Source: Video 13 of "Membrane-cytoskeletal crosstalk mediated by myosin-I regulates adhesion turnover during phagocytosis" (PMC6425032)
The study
The authors compare bone marrow-derived macrophages from wild-type mice with those from double-knockout mice lacking two actin-based motors that can bind membrane, myosin 1e and myosin 1f, and test what these motors do when macrophages engulf antibody-coated targets.

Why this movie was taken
It looks at actin in living cells during "frustrated phagocytosis", in which a macrophage spreads on a flat IgG-coated coverslip as a stand-in for engulfing a particle. In this assay the cells form actin waves made up of many small actin spots, which the authors treat as adhesion sites. The cells express EGFP-actin and are imaged by TIRF microscopy, which shows only the part of the cell next to the glass. Grey levels appear inverted, so darker means more actin signal. Left panel: WT; right panel: dKO (double knockout). Each shows part of a cell. The printed clock (minutes:seconds) runs from 00:00 to 06:35, about 5 s per frame over 80 frames. No scale bar is visible in the frames checked.

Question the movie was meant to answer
How does actin at the cell-glass contact behave over time in WT and dKO macrophages, and does it differ between them?

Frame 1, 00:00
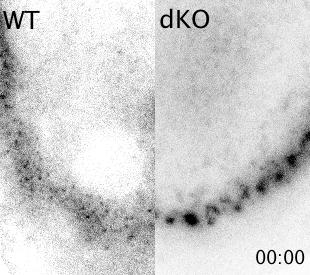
Both macrophages are trying to engulf a surface they can never close around. Fcγ receptors bind the IgG on the coverslip and, as known from other work, signal through Syk and Rho-family GTPases to drive Arp2/3-dependent actin assembly. On a particle, that actin would push the phagocytic cup forward; here it gathers in an arc at the contact, built from small spots that the authors treat as adhesion sites. Myosin 1e and 1f can link actin to the plasma membrane through their motor heads and lipid-binding tails, so they could influence membrane tension, spot spacing or how fast spots turn over. The double knockout tests that.

At this first time point, EGFP-actin in the WT cell forms a broad, diffuse band peppered with many fine spots, while the region inside is mostly poor in actin near the glass, apart from a weaker patch at one side. The dKO cell concentrates its actin into a narrower arc of fewer, larger, dense clumps, some of them with paler centres, perhaps clusters of spots. The organisation therefore already differs, though signal strength cannot be compared because the panels differ in contrast and noise. Whether WT spots turn over faster, or the arcs travel, cannot be judged from one frame.

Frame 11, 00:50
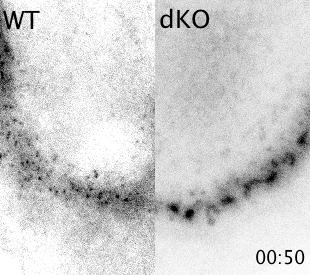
The WT macrophage is moving its actin wave inward, most clearly along the stretch beside the actin-poor zone. New spots appear on the wave's inner side, where one small group now lies ahead of it within formerly actin-poor contact, while spots on the outer side fade to a faint haze. The band becomes narrower and denser, although its flank advances little. Several spots on that flank hold their places for the whole 50 seconds, as adhesions anchored to the IgG would. Assembly ahead and disassembly behind, probably by Arp2/3 nucleation and cofilin-type severing, would move the wave without individual spots travelling. Contractile pulling could still contribute where the band advances, since single spots are hard to follow there.

The dKO arc creeps inward less. Its largest clump persists throughout, shrinking and drifting slightly inward, while its neighbour breaks into weaker spots and then becomes dense again nearby. Farther along, one clump slides sideways along the arc by most of its own width, and the clump it approaches spreads into a strand and dissolves. The dKO actin therefore still remodels, but within long-lived clusters that seem loosely held in place. Myosin 1e/1f may help anchor such clusters through their membrane link, which one cell cannot prove.

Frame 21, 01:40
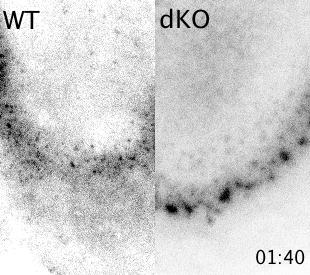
The WT macrophage advances its actin wave by building a new band inside the old one, most clearly beside the actin-poor zone. Scattered spots first appear along the inner edge while the old band is still dense. By about 01:15 they form a row there as the old band turns diffuse, and by 01:25 the inner band is dense and the outer one is haze. This overlap strengthens the case for assembly ahead and disassembly behind, since pulling alone would carry the old band inward. The lingering haze suggests that the spots disassemble before the surrounding actin clears. By 01:40 the new band is already sparser.

The dKO arc barely moves inward as a whole, but clumps drift within it. One growing clump slips a little sideways and then inward without breaking up, and a flank clump slides along the arc by about half its width. Two neighbouring clumps stay near their places but exchange dominance, while the stretch farther along thins into weaker spots. Faint actin appears on the inner side without replacing the arc. The knockout cell therefore shifts some clumps as units and has not yet built a second band ahead; whether the missing motors cause this, one cell cannot establish.

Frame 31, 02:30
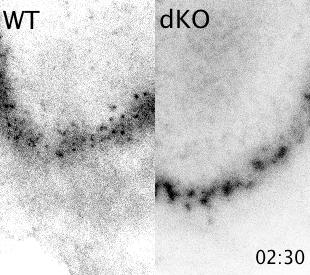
The WT macrophage again moves its wave inward by seeding spots ahead of it. At 01:50 isolated spots stand in the actin-poor zone; by 02:15 the band has reached them, and by 02:30 new spots lie farther in. The band's outer side clears behind it, fastest beside the zone it is invading. Some spots hold their places for several frames, favouring local assembly and loss over transport. Beyond the trailing haze, the cell's outer margin is already withdrawing.

The dKO cell now remodels more strongly. Around 02:05 its largest clump breaks into separate small spots that extend inward, supporting the idea that clumps are clusters of spots. By 02:30 they have condensed into an elongated cluster inside the old position, and a new clump has condensed on the flank where the arc had thinned. The knockout can therefore replace old actin, but patchily: the central clump instead drifts inward by about half its width while staying whole. Myosin 1e/1f may help keep spots apart and held in place, perhaps through membrane tension, which these images do not measure.

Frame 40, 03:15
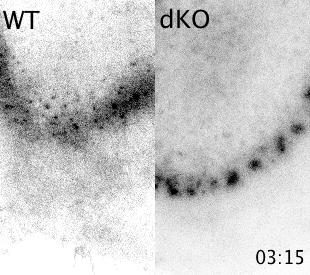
The WT macrophage moves its wave past spots that stay put. Two spots seeded ahead of the band at 02:30, on the flank, hold their positions through 03:15 while the dense actin spreads over them; the band is then dense there and its outer side clears. Spots on the opposite flank have stayed in place since the start of the movie. Both favour local assembly and loss over contractile transport. In the centre, a loose field of new spots forms ahead from about 03:00. The cell's outer margin keeps withdrawing, leaving thin strands that are probably retraction fibres, although membrane lifting out of the TIRF layer could contribute.

The dKO cell resolves its arc into separate, spaced clumps, losing the outlying spots by 02:50. The central clump gains a spot on its inner side around 02:50, and by 03:15 the two have fused into a single clump farther in, so the old clump is partly drawn inward rather than simply replaced. A faint spot well ahead of the arc appears from about 02:45 and dims again. A new clump condenses from haze farther along. Since WT flank spots have lasted over three minutes, clump persistence alone cannot show slowed turnover; the clearer differences are clustering, drifting clumps and limited advance.

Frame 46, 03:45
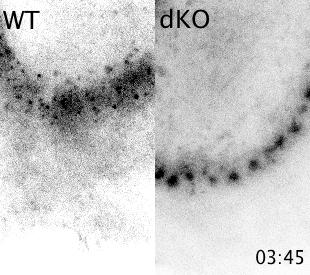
The WT macrophage carries its wave past adhesion spots that stay anchored. The two prominent flank spots, probably the pair seeded ahead of the band, keep their positions throughout. The dense actin around them shifts inward, leaving them on its trailing edge by 03:45. Contraction of a connected network should drag them along, so local assembly and loss now looks much likelier. In the centre, the loose field of spots fills into a continuous band by about 03:25, and a dense patch follows by 03:45; more spots already lie ahead. My earlier idea that spots disassemble before the surrounding actin does not hold generally: these outlast it, so spot cores and the actin between them probably turn over separately.

The dKO cell barely shifts several clumps along its flank, but one group steps inward. There, a spot grows on the inner side of a clump and replaces it as the outer one fades. Assembly and loss can therefore be coupled without myosin 1e/1f, though more locally and less synchronously in this cell.

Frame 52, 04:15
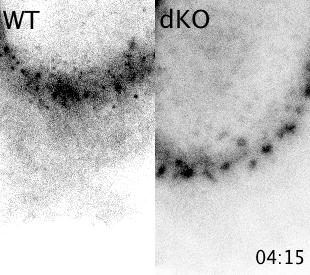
The WT macrophage moves its wave on and leaves its anchored adhesions behind. The two flank spots still have not moved, but the dense actin has withdrawn from around them; by 04:15 one is weakening while the other sits isolated in faint haze. Elsewhere the front reaches and absorbs a spot seeded ahead of it, and the central dense patch re-forms farther in. The spot cores thus outlast the actin network around them, perhaps because adhesion to IgG stabilises them. The outer margin keeps withdrawing, and its thin strands are lost from view by about 04:00.

The dKO cell advances by replacement in larger units, and some of its actin also moves sideways. One clump breaks up by about 04:00, and spots appear inside its old position; one grows well ahead of the arc where a faint spot had stood around 03:00. On the flank, one clump stretches along the arc into a new dense clump between 03:45 and 04:05 as its old position and its other neighbour fade. The next clump slides the same way by more than half its width while staying whole. Sideways shifts like these are not evident among the WT spots and suggest weaker anchoring, although unresolved assembly on one side of a clump could look the same.

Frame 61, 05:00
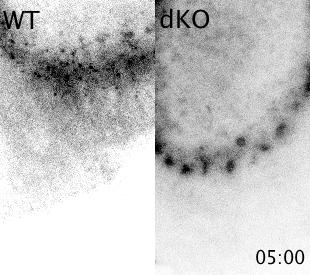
The WT macrophage advances its wave again, and the anchored adhesions it left behind come apart. The last flank spot weakens sharply by 04:30, and a faint remnant stays at the same place until about 05:00, never carried inward. A core can therefore outlast the network around it, but not indefinitely, perhaps because assembly no longer feeds it. Small spots gather ahead of the centre by 04:30 and stand apart in the actin-poor zone by 04:45. By 05:00 the band has closed up toward them, with more spots scattered farther in. The dense central patch clears more slowly, leaving an outward tail that fades last, so disassembly is uneven here too. The outer margin keeps withdrawing.

The dKO cell shows anchored and sliding clumps side by side. One outer clump fades while the spot inside it strengthens without moving, showing a paler centre around 04:30 that suggests a small rosette. Along the flank, the clump already on the move slides sideways by about its own width before slowing, and stays whole. A fainter spot ahead of the arc dims instead of maturing. Anchoring and local replacement thus survive without myosin 1e/1f, but not every clump is held, and the knockout's actin remains in fewer, larger units.

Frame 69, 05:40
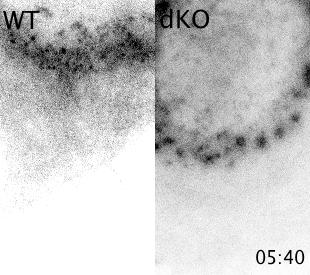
The WT macrophage fills actin in around an adhesion that was already in place. A spot seeded on the band's inner side at 05:00 holds its position to 05:40 while the dense network closes up to it and clears from the outer side. More spots form ahead in loose arcs, with a small group far inside from about 05:20. The outward tail of the old central patch fades slowly, so disassembly there still lags, and the outer margin keeps withdrawing.

The dKO cell makes its most coordinated step so far. Several neighbouring outer clumps weaken from about 05:05, and many small spots replace them farther in by 05:20–05:25; some then gather into a denser cluster. Along the flank, one clump stays anchored while its neighbour is replaced slightly inward and a new one appears farther along. My earlier view that this actin stays in fewer, larger units was too rigid: clumping comes and goes. Myosin 1e/1f may therefore help keep assembly fine-grained and continuous, rather than enabling the wave itself.

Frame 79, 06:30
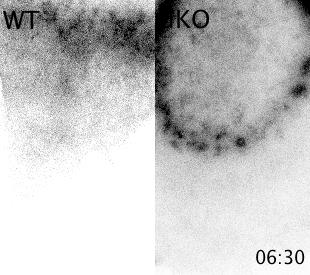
Both macrophages draw their actin waves farther inward around adhesions that stay fixed. In the WT cell, a strong spot within the band at 05:40 holds its place until about 06:15 while the band clears from around it, then weakens and is lost by 06:30. The flank clears first, by about 06:05, and the band closes up ahead. The fine spots blur after 06:15, so slight defocus could exaggerate their loss. The outer margin continues to withdraw, now at a second side too.

The dKO cell closes its wave around the actin-poor zone from several sides. Dense actin advances from both flanks, strongly on one from about 05:45, where it forms a nearly continuous band. One clump stays anchored throughout while its flank neighbours fade by 06:20, leaving faint spots slightly inside, and another clump grows dense farther along. Continuous advance is therefore possible without myosin 1e/1f. Along the centre the dKO wave still covers only about half the WT distance within its panel, and its spot organisation stays coarser and less even.

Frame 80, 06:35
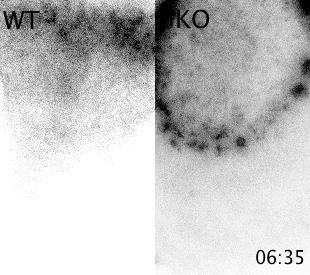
Neither macrophage reorganises its actin measurably in these last five seconds, which fits the pace seen earlier: replacing a spot or clump took roughly 15 to 30 seconds, and many individual adhesions lasted minutes. The WT cell keeps its dense band and diffuse trailing actin in place. The dKO cell holds its clumps, including the long-anchored one, around the actin-poor zone; their slightly crisper substructure is within frame-to-frame variation.

Over the whole movie, both cells move actin waves inward by building new spots ahead and losing old ones behind. WT spots stay essentially where they form, whereas several dKO clumps also drift inward, fuse or slide sideways along the arc, although others stay anchored. The wave therefore does not require myosin 1e/1f. The dKO cell arranges its actin in coarser, clumpier units that advance less evenly and less far, whereas the WT cell spreads finer spots through a broader band. These motors probably help space adhesions and hold them in place through their membrane-actin link, but one cell per genotype, with different contrast, cannot establish that or a difference in turnover rate.

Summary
Each macrophage tries to engulf a surface it cannot enclose. Known Fcγ receptor signalling drives Arp2/3-dependent actin assembly, which here forms an inward-moving wave of small adhesion spots. Both cells advance the wave by building spots ahead and losing those behind. WT spots stay where they form; several dKO clumps also drift, fuse or slide.

The WT cell starts with a broad, finely spotted band (00:00). It builds a new band inside the old one by 01:25 and repeatedly seeds spots ahead (02:30, 03:45, 05:20). Two flank adhesions stay put as the dense network passes; the last weakens by 04:30 and is gone just after 05:00. Other flank spots hold their places for over three minutes from the start. The cell's margin is withdrawing by about 01:40.

The dKO cell starts with a narrow arc of large clumps. One slides sideways at once (00:00–00:50), and the central clump drifts inward and then fuses with a spot ahead (00:15–03:50). Its largest breaks up around 02:05. A flank clump slides along the arc by nearly twice its width (03:15–05:00), then stops, while another stays anchored from about 04:10 to the end. By 06:35 dense actin closes around the actin-poor zone from several sides.

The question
The movie answers this partly. In both cells contact actin moves inward as a wave, so myosin 1e/1f are not required for it. The cells differ in organisation: WT actin forms many fine spots within a broad band, whereas dKO actin gathers into larger, separated clumps replaced unevenly (00:00, 03:45, 05:40). They also differ in anchoring: over 40 seconds the mean squared displacement of tracked dKO spots is about 2.5 times that of WT spots. Splitting of dKO clumps (02:05, 05:20) and the long-anchored clump show that neither contrast is absolute. The WT wave crosses about 2.5 times as much of its panel along the centre, but unstated scales prevent a firm speed comparison. One cell per genotype, different contrast and late WT blurring leave turnover rates and the genotype's causal role unresolved.

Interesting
First, dKO clumps slide sideways while WT spots stay anchored (03:15–05:00). Without the motors, the actin may be poorly tethered to membrane and bound receptors. I am confident of the shift, less so that whole clumps travel, since lopsided assembly could mimic it. Movement is not unique to knockouts: adhesion-like actin teeth also move forward in other macrophages with these motors present [PMC8585483]. Photoactivated actin with labelled Fcγ receptors, and rescue with motor-dead or lipid-binding-deficient myosin, would test it.

Second, WT adhesion cores outlast the dense actin around them (02:30–05:00). Cores and network may turn over separately, perhaps because integrins or bound IgG stabilise the cores. I am fairly confident of the persistence, but not of the cause. Two-colour TIRF of actin with paxillin or vinculin, plus photobleaching, would test it.

Third, dKO clumps split into small spots, and some have paler centres (00:00, 04:30). They may be adhesion clusters or podosome-like rosettes; in RAW macrophages, losing both motors gives fewer single actin teeth and more rosettes [PMC13142426]. I am moderately sure they are clusters. Super-resolution imaging with adhesion markers would test this.

Fourth, the WT margin withdraws at about the wave's own pace (03:15–06:35). Loss of outer adhesions may release the edge, or contraction may pull it. The withdrawal is clear, though membrane lifting could contribute; the link is a guess. Combining a membrane marker, interference reflection microscopy and myosin II inhibition would distinguish these.

